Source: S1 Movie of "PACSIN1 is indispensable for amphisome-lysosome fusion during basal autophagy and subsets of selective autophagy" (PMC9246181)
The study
The authors investigate whether PACSIN1, a membrane-binding protein, has a role in autophagy, mostly in cultured human cells. They also use C. elegans mutants of sdpn-1, the worm homolog of PACSINs, to test its role in a whole animal that makes an aggregation-prone protein.

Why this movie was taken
It is one of four locomotion movies for a bending (thrashing) assay, in which wild-type and sdpn-1 mutant worms are compared at day 1 and day 5 of adulthood. This one is the wild-type control at day 1: a worm expressing human α-synuclein fused to YFP in its muscles (unc-54 promoter), otherwise normal for sdpn-1. Worms were grown at 20°C and recorded in M9 buffer; the assay counts body thrashes over 30 s. The view is a single panel that looks like ordinary transmitted light, so the YFP is not shown. Scale bar 1 mm, printed at lower right. No clock is printed, and the frame interval and whether the clip covers the full 30 s are not stated.

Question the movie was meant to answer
How does a day 1 adult of this control strain move in liquid, and how often does its body bend?

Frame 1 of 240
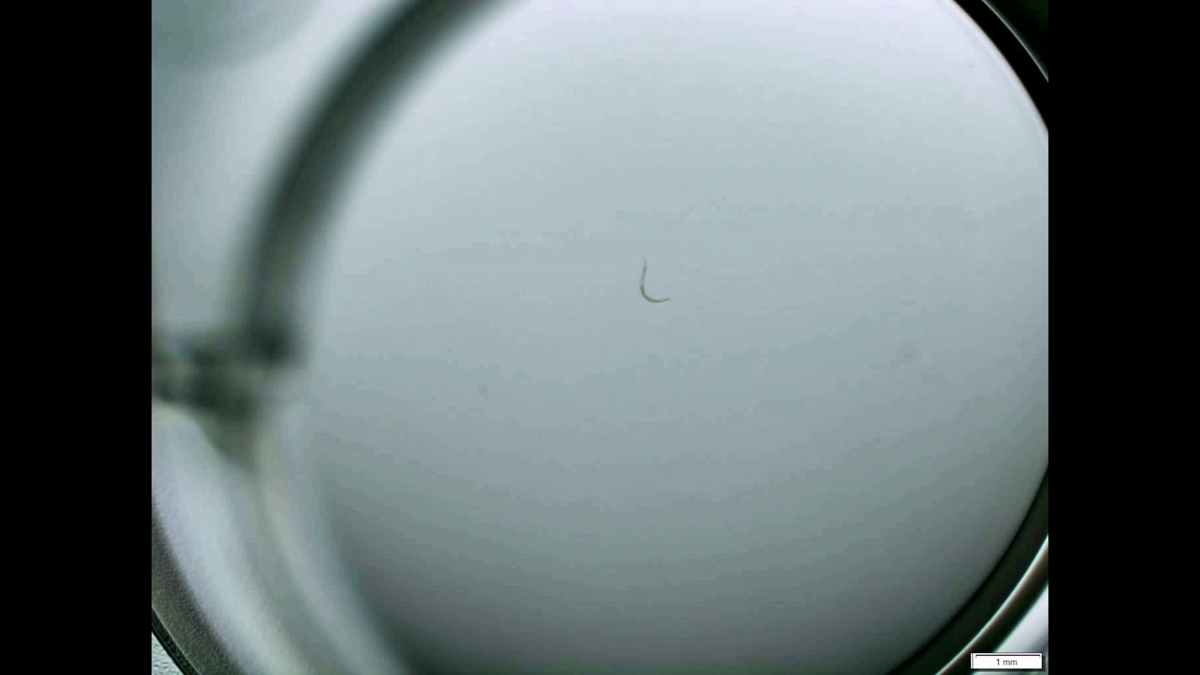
A single adult C. elegans hangs in M9 buffer, caught in one deep bend that makes its whole body a J, with the bend nearer one end and the other half almost straight. Muscle on the inside of that curve is presumably shortened while the opposite side is stretched, although one frame cannot show whether the bend is growing or relaxing. Neither dorsal and ventral nor head and tail can be told yet: one end looks finer and paler, but a clear head tip and a thin tail could both look like that at this size.

The body wall carries four longitudinal strips of muscle, two dorsal and two ventral, pulling against a pressurised, elastic cuticle. Cholinergic motor neurons excite one side while GABAergic neurons relax the other, and stretch feedback helps pass the bend along the body. In other work, worms in liquid swap the crawling S-wave for fast, long-wavelength C-shaped bends, and this single curve fits that swimming posture.

Here those same muscles make α-synuclein::YFP, an aggregation-prone load that autophagy helps clear, so bend frequency reads out how well the neuromuscular system works. With sdpn-1 intact and the animal at day 1, it sets the young baseline for the mutant and day 5 comparisons. The worm is roughly 0.95 mm long, consistent with a young adult; its rhythm needs later frames.

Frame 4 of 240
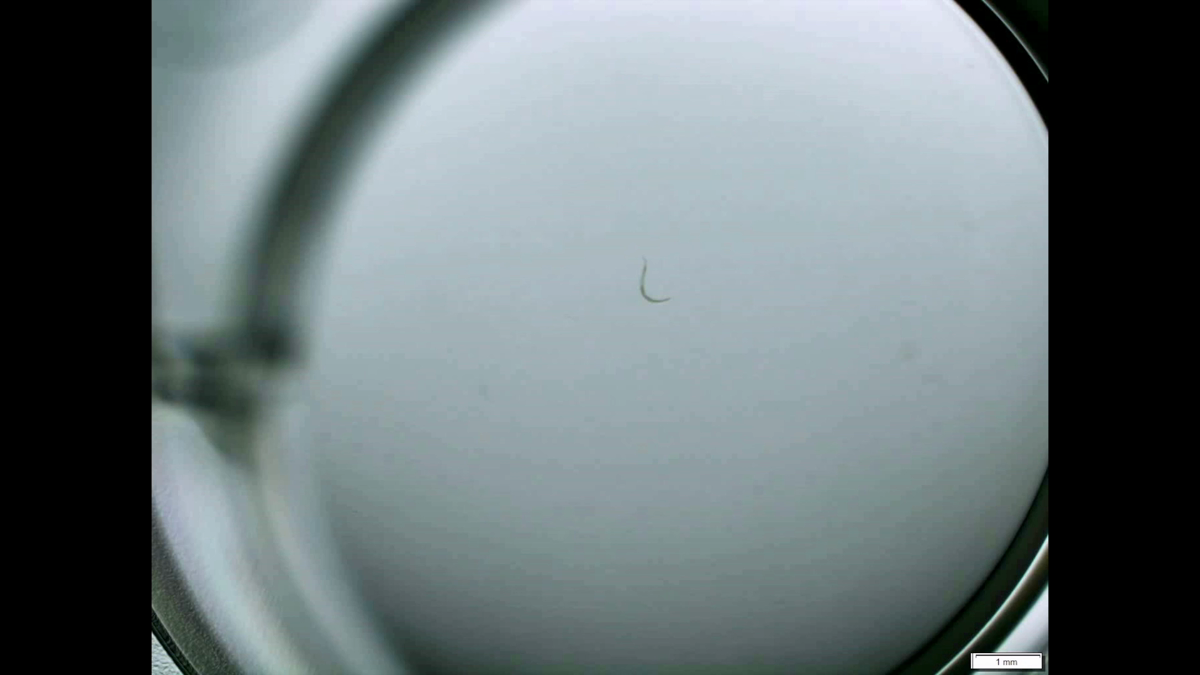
The worm holds the same J-shaped bend over these four frames: neither the curve nor either end shifts, and the body does not drift in the buffer. No half-stroke can be counted yet, and whether the bend was growing or relaxing remains open.

If the clip spans the full 30 s, this interval is roughly 0.4 s. Young adults in other work swim at about one to two full bend cycles per second, so a thrashing animal should have changed shape visibly in that time. A brief pause with the muscle on the inside of the bend still active is possible, but even a resting worm tends to drift a little in liquid. So complete stillness more probably reflects a repeated opening image or a much shorter frame interval, and should not be read as paralysis or α-synuclein toxicity.

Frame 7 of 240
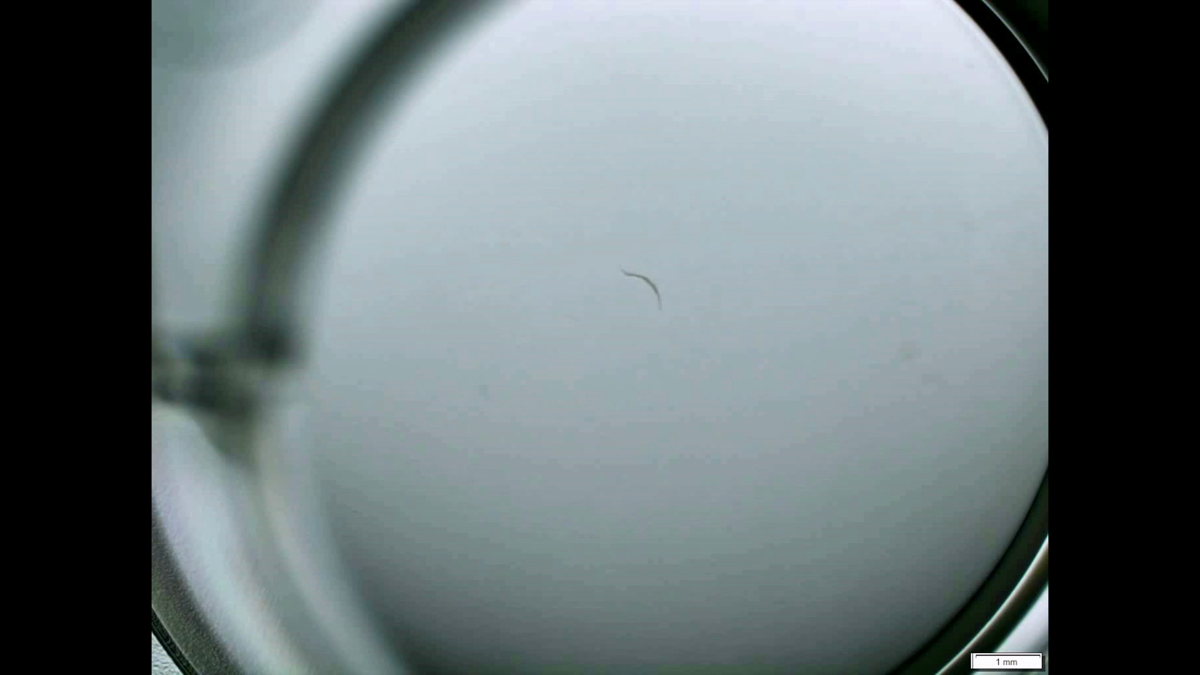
The worm is now swimming: a bend on one side of the body has given way to a bend on the opposite side, the first reversal to count. The old J-bend leaves through one end while the new curve forms near the other, making a brief shallow S. That new curve then travels to mid-body, and the leading tip begins to flick back the other way. Muscle on the two sides has presumably contracted in turn, each burst spreading along the body as motor neurons respond to the bend ahead.

Because forward swimming sends waves from head to tail, the end where new bends start, which is the finer and paler one, is probably the head, unless the worm is swimming backward.

The single large jump after four identical images, followed by smaller steps, favours a held opening image over a real pause. Bending in both directions argues against paralysis, but one reversal cannot give a rate.

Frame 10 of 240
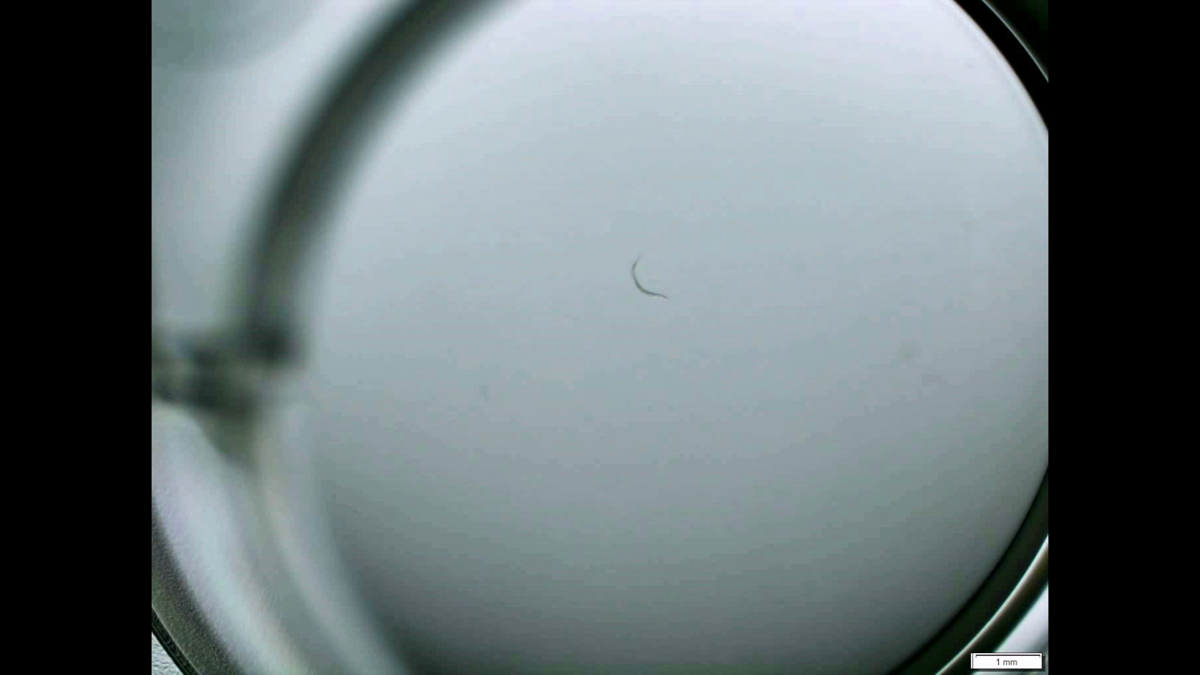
The worm completes a second reversal: the mid-body curve unwinds and the body bends deeply to the other side, back to the side of the opening J. In between, the body is almost straight. The end I called the head already curves the new way while the far end keeps the old bend, and the new curve then takes over the mid-body as a C. The same end leads again, which strengthens the head assignment and forward swimming, though not conclusively.

Underneath, cholinergic drive has probably switched to the muscle now on the inside of the curve, while GABAergic neurons relax the opposite strips. The worm stays almost in place, so this is mostly flexing rather than progress.

The mid-body switches sides in three to four frames, but the new bend has barely reached the rear, so the half-stroke is not yet finished. If the clip spans 30 s, a half-cycle of at least four frames lasts 0.5 s or more, so the rate is about one full cycle per second or a little less. At day 1, the α-synuclein load has not prevented strong alternating bends, but a steady rate needs more strokes.

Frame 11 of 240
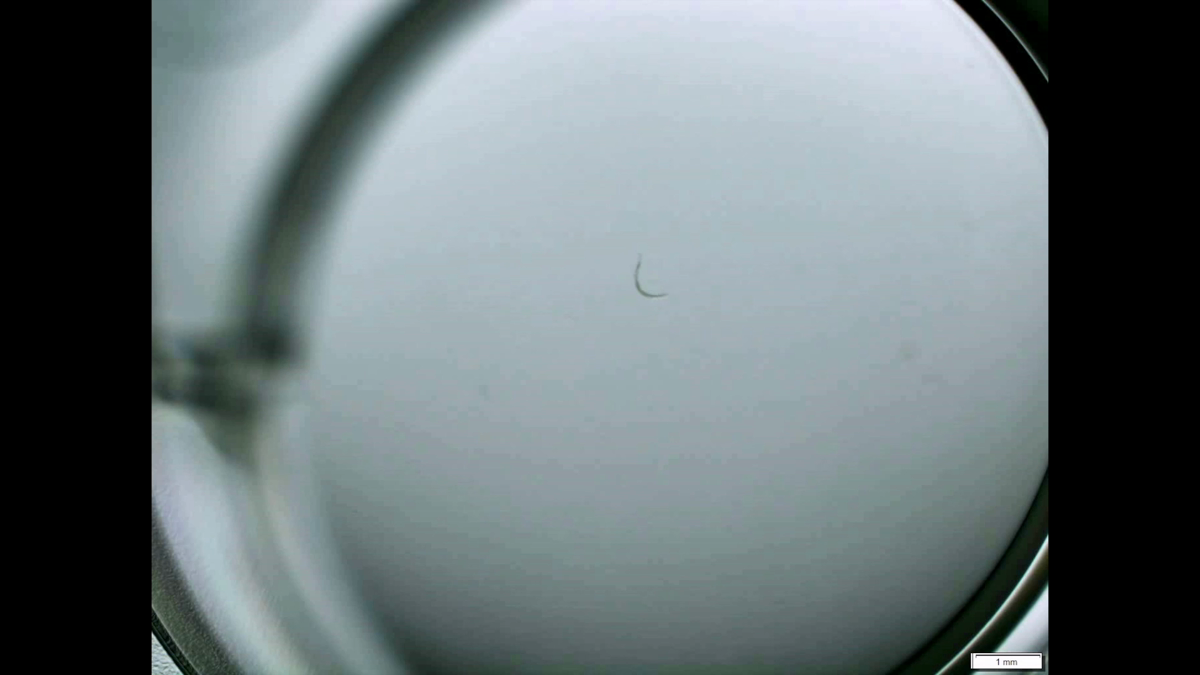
The worm is carrying its current bend toward the tail rather than starting a new stroke. The deepest curve has moved from mid-body into the half behind it, and the far end has lost the slight opposite bend left from the previous stroke and now curves the same way. Meanwhile the presumed head end has straightened, and its faint tip may be starting to turn back, though it is too indistinct to count as a reversal.

This order, with the front releasing while the rear bends, supports a head-to-tail wave and so forward swimming. Muscle on the inside of the curve is probably relaxing near the head while the next segments back contract, recruited by motor neurons that sense the bend ahead.

The body again forms a J like the opening posture, so nearly one full cycle may have passed since movement began. The held opening images make that period uncertain, and the count stays at two reversals.

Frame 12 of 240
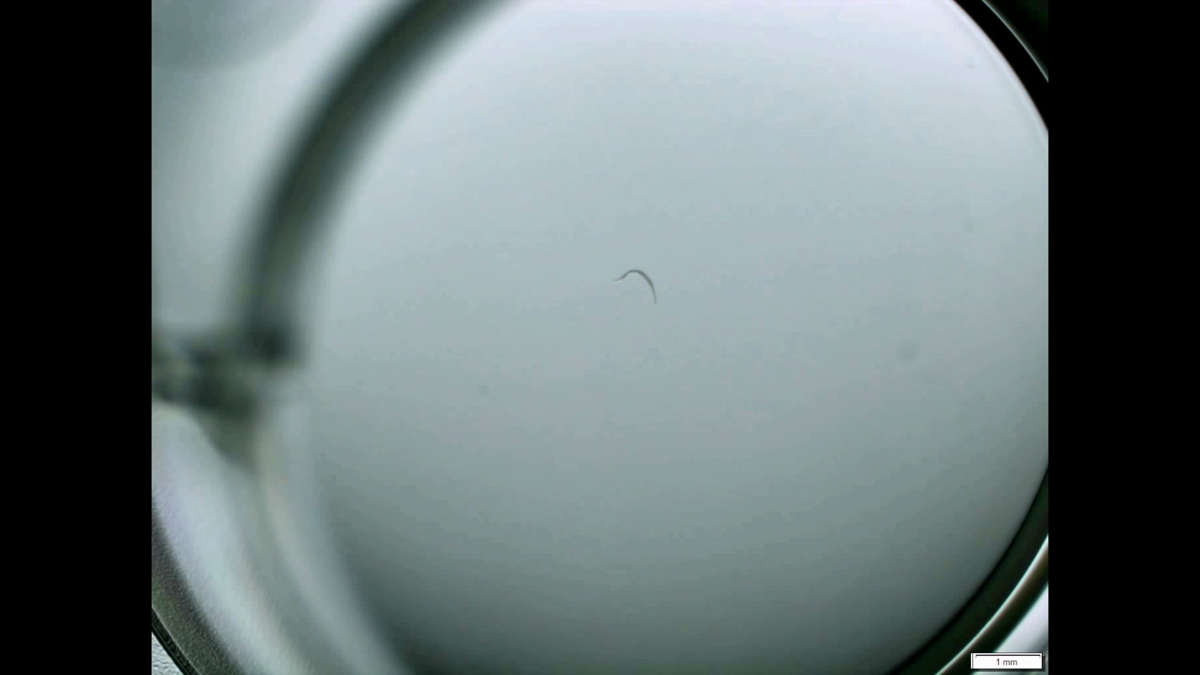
The worm reverses its body bend for the third time: the J has given way to a C curved to the opposite side, with the front and mid-body now bent the new way. The presumed head has swung across by about half a body length while the far end has moved much less, so the front again drives the stroke. The head tip already hooks slightly back the other way, probably the start of the next bend, which would mean the front begins a new stroke before the rear finishes this one.

Underneath, muscle on the newly inner side has probably shortened as GABAergic input relaxed the opposite strips. Tracking the ends relies on their shortest likely paths: if they were swapped, that hook could instead be the old bend leaving the tail.

The second reversal was seen about two frames ago, so alternation continues briskly. This whole-body switch falls within one frame step, so the sampling, or a skipped image, hides the wave's passage and leaves the stroke rate approximate.

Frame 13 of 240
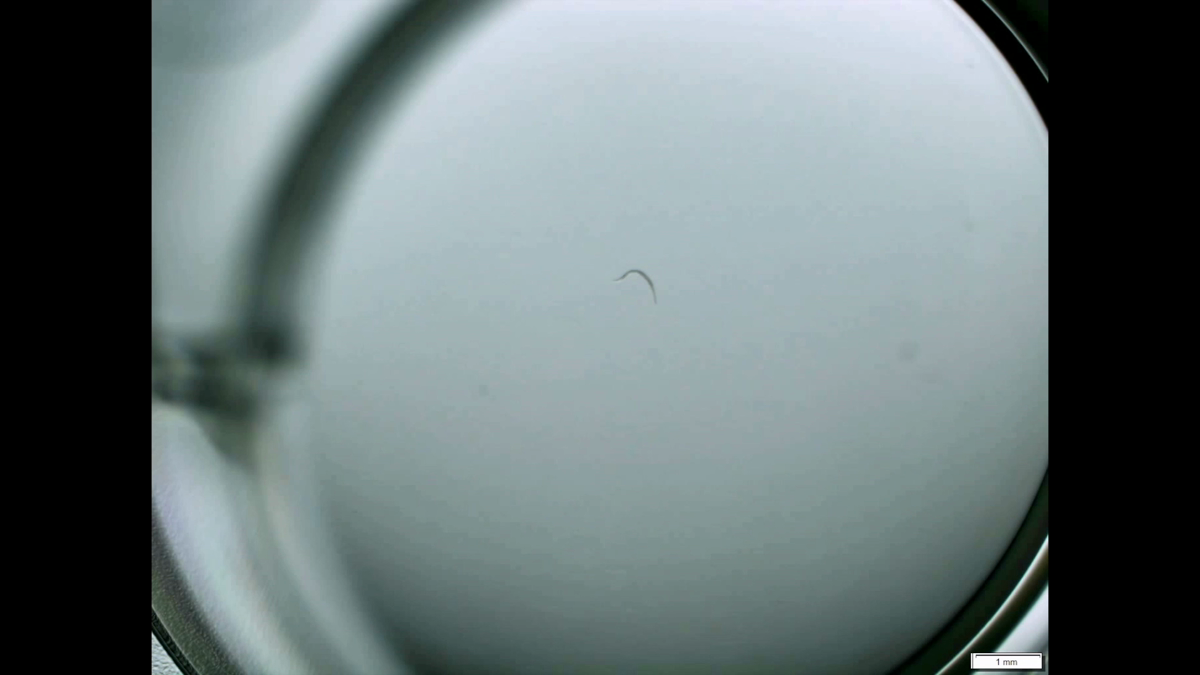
The worm shows no new movement: it keeps the same C with the small opposite hook at the presumed head tip, and neither end nor mid-body has shifted. The count stays at three reversals.

A real pause in mid-stroke is unlikely. The hook at one end and the larger curve behind it look like two phases of a travelling wave, and a worm with muscle active on opposite sides at different points along its body should keep changing shape. Even if the motor neurons fell silent, the stretched cuticle would probably begin to spring back and the body would drift. An exact match therefore more probably means a repeated image, as at the start of the clip, and it comes just after the unusually large jump into this posture. Uneven image timing would explain both, so stroke rate is better averaged over many bends than read from single steps, and this stillness says nothing about muscle weakness or α-synuclein toxicity.

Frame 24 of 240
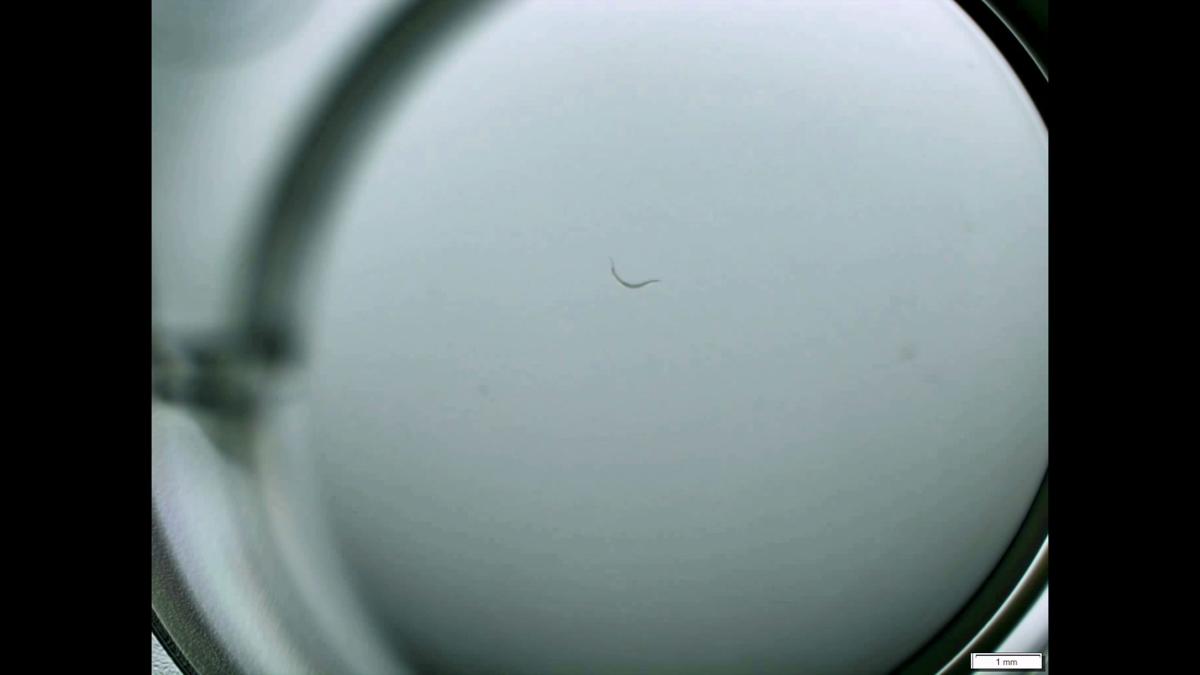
The worm keeps thrashing, adding a fourth reversal and probably a fifth and sixth. The small hook at the presumed head grows while the older curve retreats rearward, then the new bend takes over the body, back on the side of the opening J. This growth supports the hook as a new bend and weakens the swapped-ends alternative. Next the front curves the other way while the rear keeps its bend, making an S. At the end the front and mid-body have switched again, leaving a slight opposite curve at the tail, as expected if that front bend travelled back, though its passage was not seen.

Motor neurons are probably starting each burst at the front before the previous one has run out behind, with contraction alternating between the two sides. Stillness before the fourth reversal and again after it fits repeated images. Six reversals over about 17 frames would be roughly 1.2 cycles per second if the clip spans 30 s, close to the earlier estimate, with no visible weakening.

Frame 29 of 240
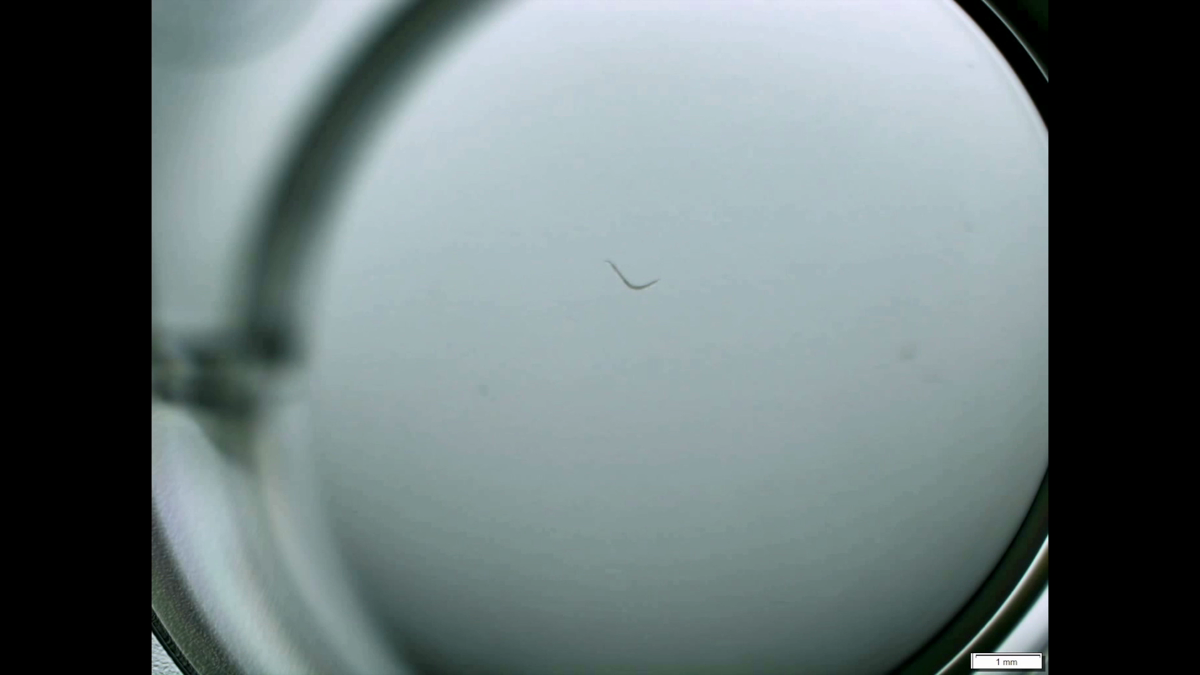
The worm passes its current bend from the front and mid-body toward the tail, without yet switching sides. The deepest curve now lies in the rear half, the tail has lost its slight opposite bend and curves with the rest, and the front has straightened. The presumed head tip hooks the other way, probably beginning the seventh stroke, but it is too small to count. This rearward passage, hidden in the last stroke, is now visible and strengthens both the sixth reversal and the head assignment.

Muscle near the head has probably relaxed while segments further back contract in turn, recruited by their motor neurons as the bend reaches them.

All of this change comes in one step after a stretch of no movement, and the wave resumes where it left off, so a held image again fits better than a pause. Counting that hold as real time would lower the estimate to about one cycle per second over a 30 s clip, with no evidence of slower muscle.

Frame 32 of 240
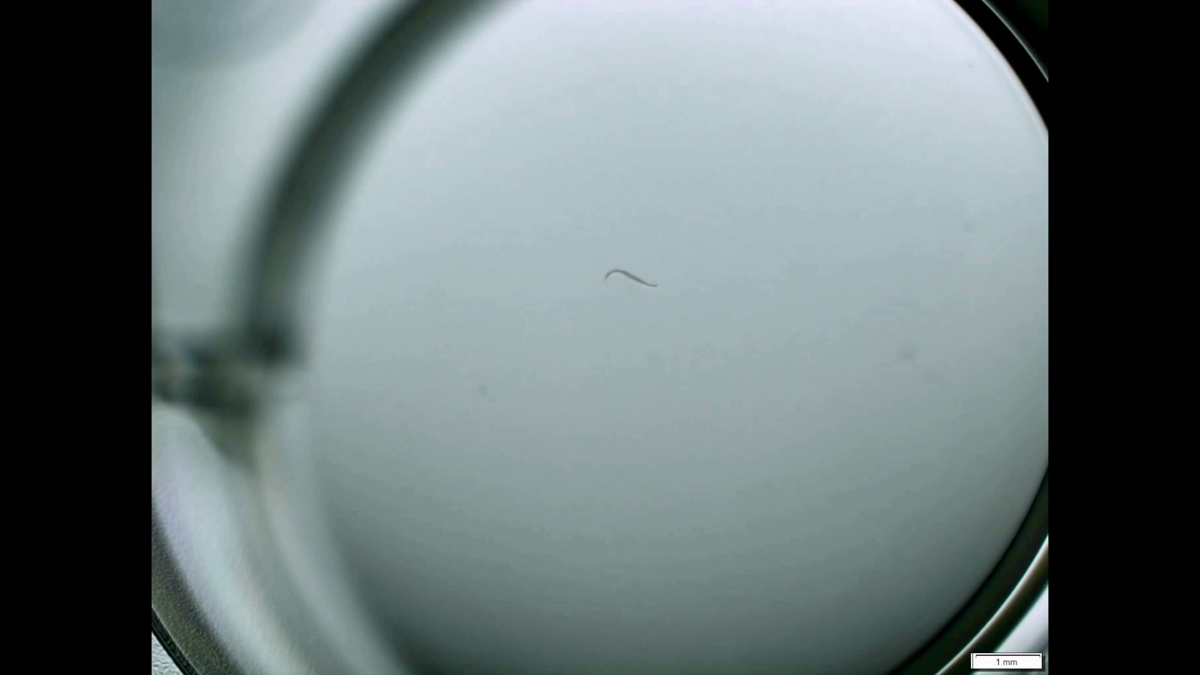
The worm launches its seventh stroke from the presumed head before the sixth has run out at the tail. The tiny head-tip hook grows into a clear bend, making an S with the older, opposite bend behind it. The front curve then deepens while the older bend shrinks to a slight upturn at the tail, leaving the mid-body almost straight between them. This confirms the hook as the start of a new bend and again supports forward swimming, but the reversal is still under way because the mid-body has not yet curved the new way.

In other work, B-type motor neurons drive forward waves and pass each bend backward through stretch coupling. Here muscle on opposite sides is probably active at the front and rear together, while the mid-body passes through its changeover.

The last frame shows no further movement, probably another repeated image. Seven reversals, once this one completes, would keep the estimate near one cycle per second for a 30 s clip.

